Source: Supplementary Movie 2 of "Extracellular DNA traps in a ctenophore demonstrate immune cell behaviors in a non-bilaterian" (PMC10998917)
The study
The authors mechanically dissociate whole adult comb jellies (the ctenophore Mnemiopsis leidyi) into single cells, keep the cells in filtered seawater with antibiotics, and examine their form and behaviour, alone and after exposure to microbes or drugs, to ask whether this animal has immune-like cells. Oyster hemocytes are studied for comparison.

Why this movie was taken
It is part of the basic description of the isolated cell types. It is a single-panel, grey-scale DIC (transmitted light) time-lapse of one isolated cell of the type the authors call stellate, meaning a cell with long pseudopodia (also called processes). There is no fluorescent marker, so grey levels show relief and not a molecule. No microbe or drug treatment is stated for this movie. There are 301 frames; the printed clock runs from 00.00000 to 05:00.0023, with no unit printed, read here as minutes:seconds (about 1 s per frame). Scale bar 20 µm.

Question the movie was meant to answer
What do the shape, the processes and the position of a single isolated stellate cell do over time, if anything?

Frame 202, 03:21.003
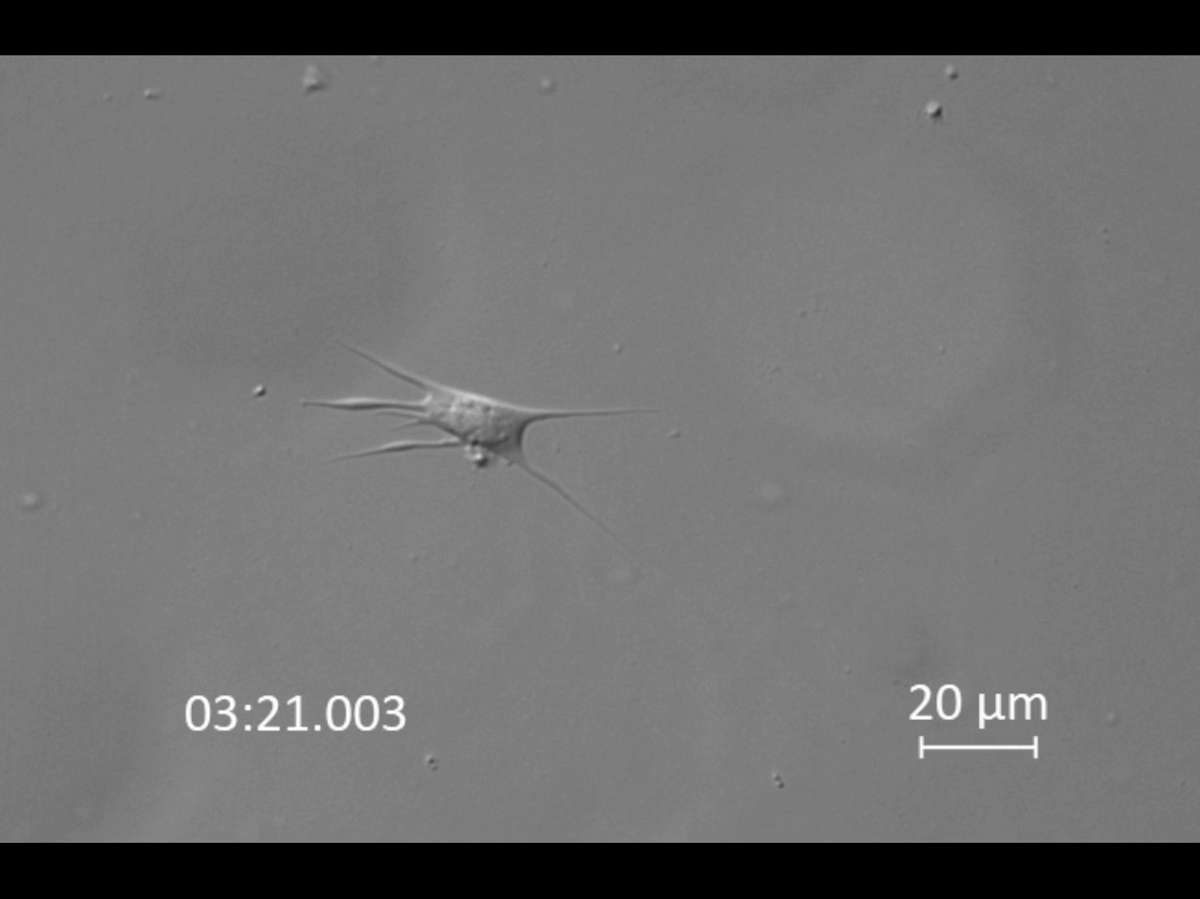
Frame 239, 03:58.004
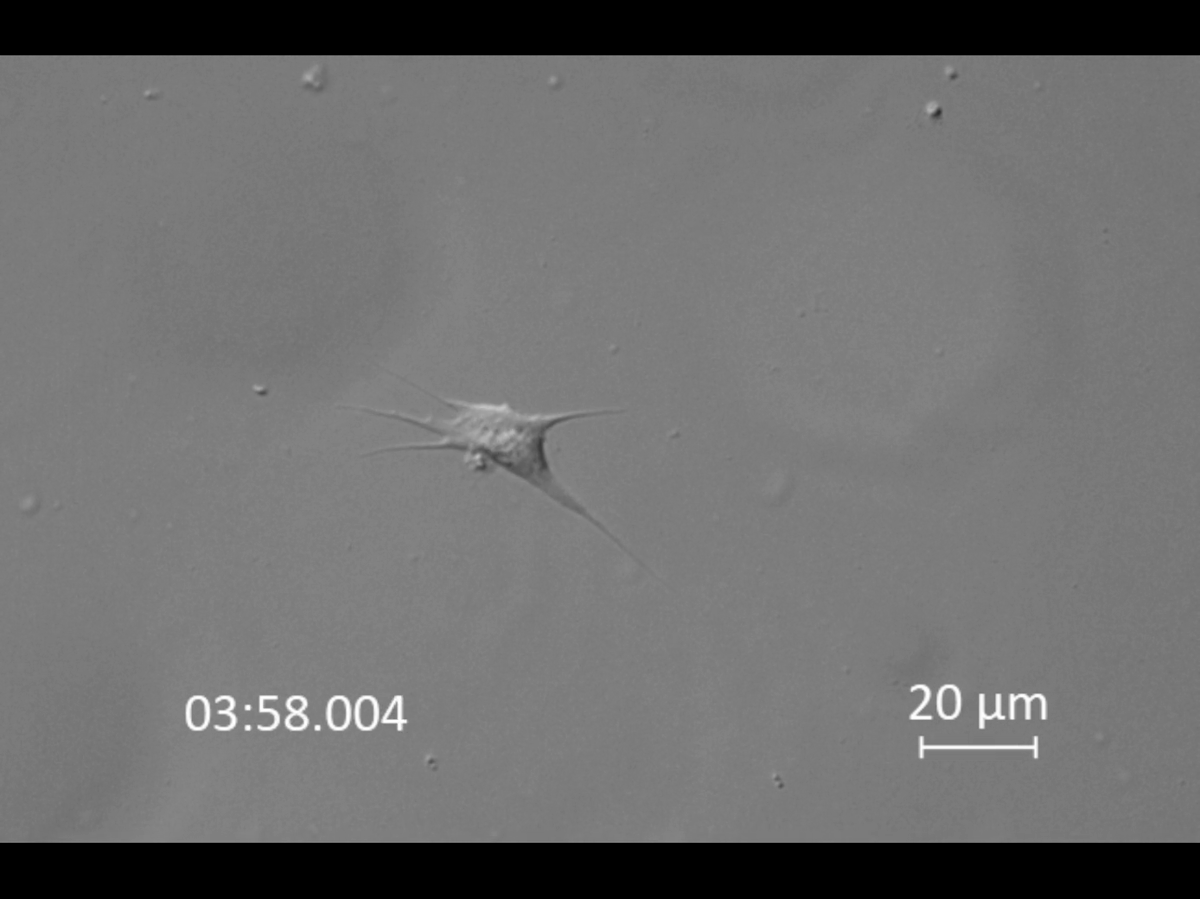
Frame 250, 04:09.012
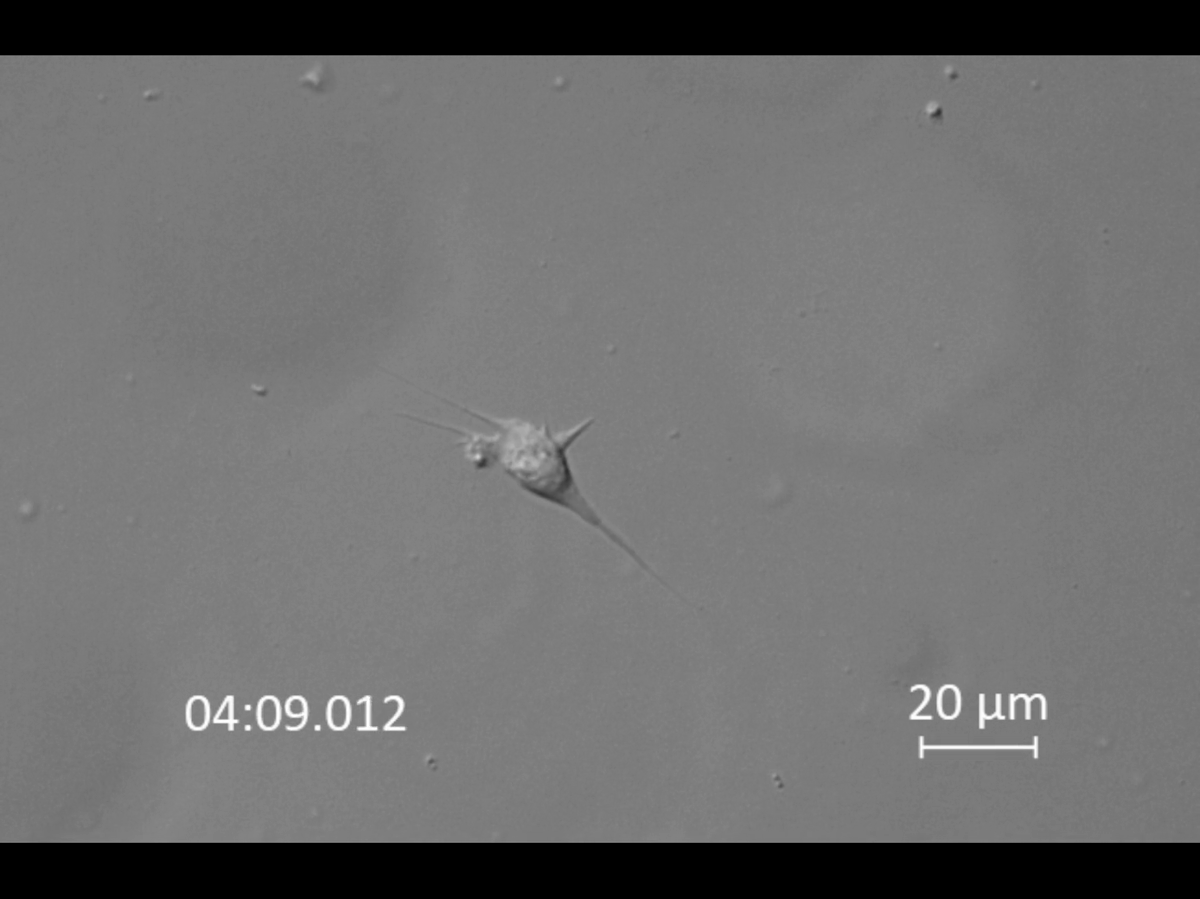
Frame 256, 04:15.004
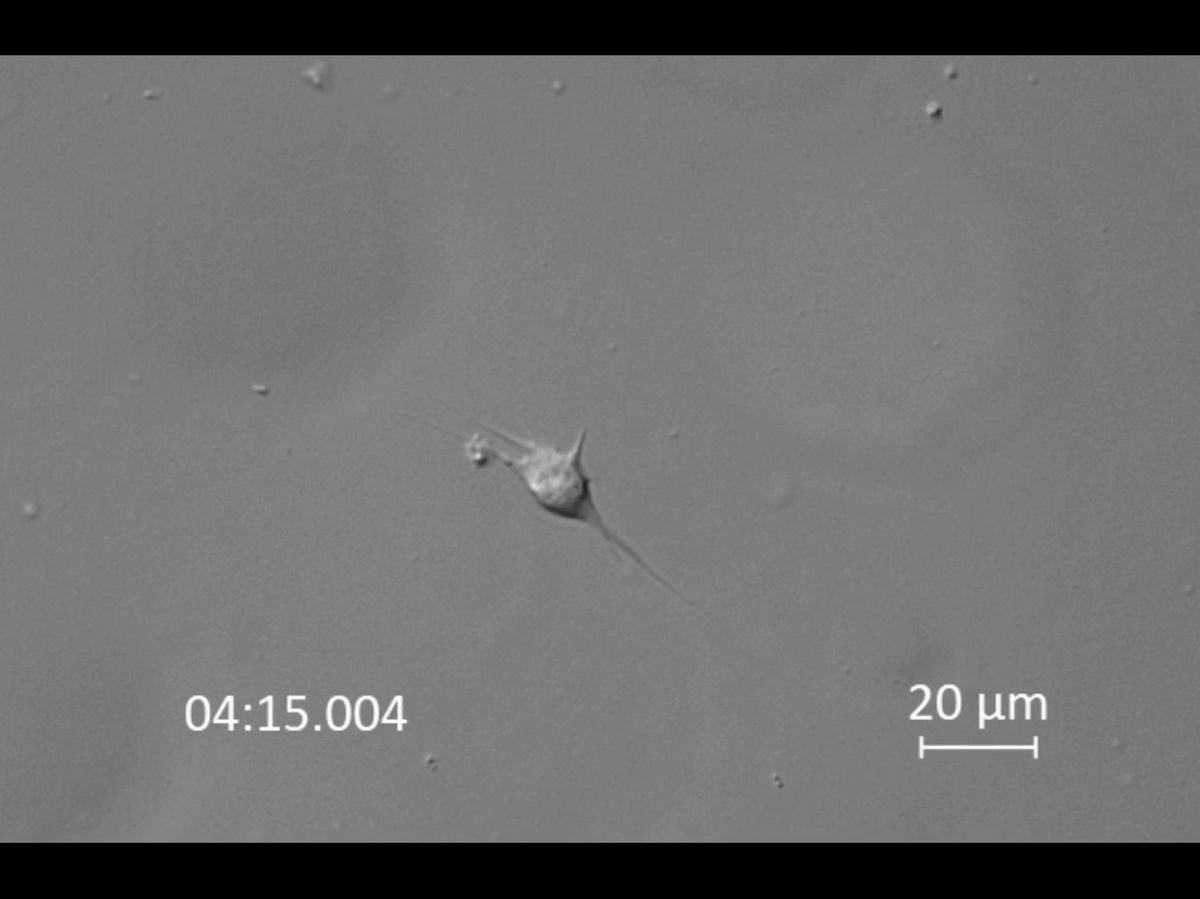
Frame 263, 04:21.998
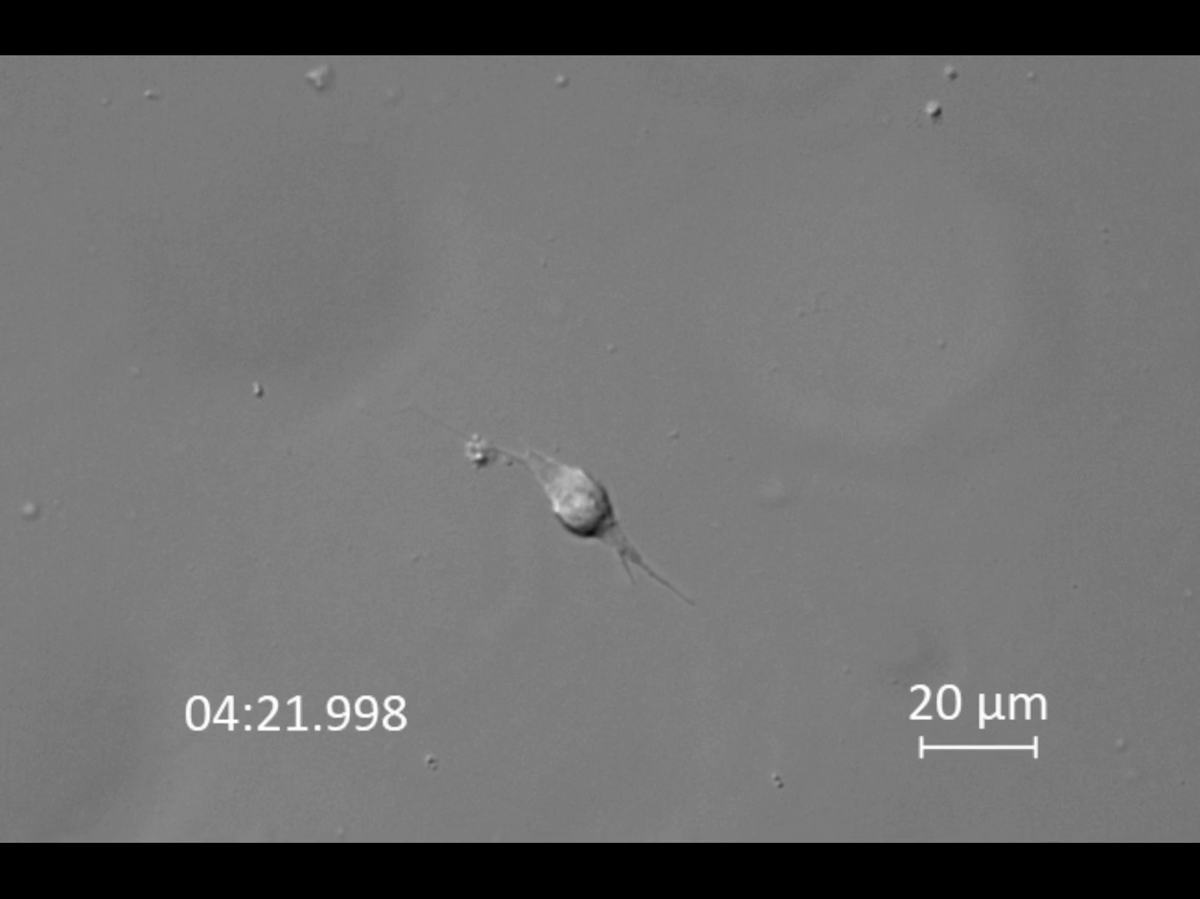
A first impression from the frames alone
The turn is prepared: one arm extends, then thickens, then the body moves and rivals are lost. Seen: the chosen arm's tip gains about 7 µm by about 03:33 while the body is nearly still. Its base then broadens while swellings in the opposite processes thin, and the body moves only from about 03:52. Rival processes shorten, detach or are drawn into threads, mostly later. Inference: direction may be chosen by competition for cytoplasm or contractile material, or by firmer grip, some 20 s before displacement. In that case arm thickening would predict the turn. Only one such turn is seen, and the lowest rival began shortening early, so cause and consequence are unresolved.

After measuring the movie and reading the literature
In this turn, arm thickens as body moves
When this single comb-jelly cell turns, one thin arm grows long well beforehand but its base thickens only at about the time the cell body starts to slide into it, and across five moves by two cells a thicker or longer arm did not reliably foretell where the cell went.

Whether an arm causes or predicts a turn needs cutting, force or many-cell tests that these files do not allow. What can be checked is order in one turn of one cell, plus four other moves (two more by this cell, two by a second cell in Movie 1).

The first reader proposed that one arm lengthens, then thickens, and that only later does the body follow and rival arms go. The lengthening is real and early: the arm grows from about 26 um at frame 180 to about 43 um at 210-222, measured from a fixed point, while the body is nearly still. The faint tip makes the exact gain uncertain.

The early thickening is not separable from the body's own movement. Texture inside the body creeps backward until frame 216, reverses by 220 and moves fast from 230-232. Relief at the arm base gains 20% at 217-220 and doubles at 227-230, then later farther out, as expected if the body front is sliding into the arm. A lead of 10-15 s remains only if the slow start is ignored.

Rivals do not all go later. The right arm had lost much of its relief by 216 and the lower-left arm by 228, but the thickest rival held until about 230 and complete detachment was later.

Does early thickening foretell direction? Over five moves in two cells: none clear, two compatible, one simultaneous, two against. The best support is the first leftward run: the left base widened about 15 s before fast motion and stayed wide while the body crept slightly back, so body entry does not explain all of it. Against, before the reversal at about 104 the left arm was the thicker one and right-arm relief 505-525 px out did not rise, although the right base looks wedge-shaped by eye. In Movie 1 one move enters a broad arm; another leaves behind the longest, stout arm, at coarse sampling. Before the turn in question the chosen arm was thinner than two rivals, though longest.

Rival or trailing arms lost relief before fast movement in two of three moves of this cell; in the third only the tip retreated first. I infer ordinary crawling by extension, release elsewhere and body transfer; adhesion and force are unseen.

The paper says only that the cell varies its pseudopodia and crawls away. Competition among arms and translocation into a swollen process are established in vertebrate cells. This is a modest new case, not evidence of a steering rule.

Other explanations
(1) Reader's: the chosen arm thickens early and predicts or causes direction. Count over 5 moves in 2 cells: 0 clear, 2 compatible, 1 simultaneous, 2 against. For: first run, left-base relief 942 to 1276-1303 in frames 19-39, ~15 s before fast motion at 52 and not explained wholly by body creep; this turn, 10-15 s before FAST motion. Against: before the reversal at ~104 the left arm was thicker (at 103, 4.8 um and relief 666 versus 3.8 um and 252) and right-arm relief at 505-525 px did not rise, though by eye the right base forms a wedge at 95-108 and at 490 px relief rose from 431 to 480-496; chosen arm thinner than two rivals at 206-216; Movie 1, 25-28. Probability 0.20.
(2) Longest arm wins. For: this turn. Against: first run went away from the longer arm; Movie 1 frames 25-28 the body moved ~73 px (~23 um) up-left, leaving its longest, stout, down-left arm. Probability 0.05.
(3) Pulling by tension in the anchored thin process. Against as a general rule: the thread on the side moved toward was slack at 112-120. Not testable at 230. Probability 0.07.
(4) Drift or focus artefact. Against: stable particle; only tip length is focus-sensitive. Probability 0.03.

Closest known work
Nearest: PMC12757058 (opened, passages): macrophages and endothelial cells with several arms on hexagonal networks; direction set by competition between protrusions, with winning and losing arms. Same: multi-arm choice. Differs: vertebrate cells, patterned network, actin measured.
PMC7642122 (opened, passages): mouse interneurons; a cytoplasmic swelling extends into the leading process and the cell body then moves into it. Same order as the reader's claim. Differs: swelling ~13 um ahead of the soma, minutes; here widening is continuous with the body front.
PMC7265309 (opened, passages): dendritic cells extend several protrusions into channels and retract all but one through microtubules, Lfc and myosin. Same: loss of surplus protrusions. Differs: chemokine, confinement, mechanism tested.
No ctenophore cell-steering study found (titles and abstracts only). Left as new: only the timing in one freely crawling ctenophore cell.

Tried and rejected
Segmented centroid as motion measure: biased by thinning processes and the debris clump; replaced by texture tracking. First texture track (4-frame steps) saturated during fast motion; redone with 2-frame steps. Body-edge measure in the early moves was confused by the clump; redone with the clump masked, where right-arm width at 490 px is capped at 4.4 um by the mask. 'Rivals weaken first in 3 of 3 moves' was rejected on recheck: left-arm relief did not fall before the reversal, and its shortening from ~93 in a check is partly the body advancing into it. Automatic track in Movie 1 lost the cell after frame 37 and its scale was read by eye (~63 px per 20 um). Movies 3 and 4: body hardly moves; Movie 5: retraction into a ball, sampled too slowly.

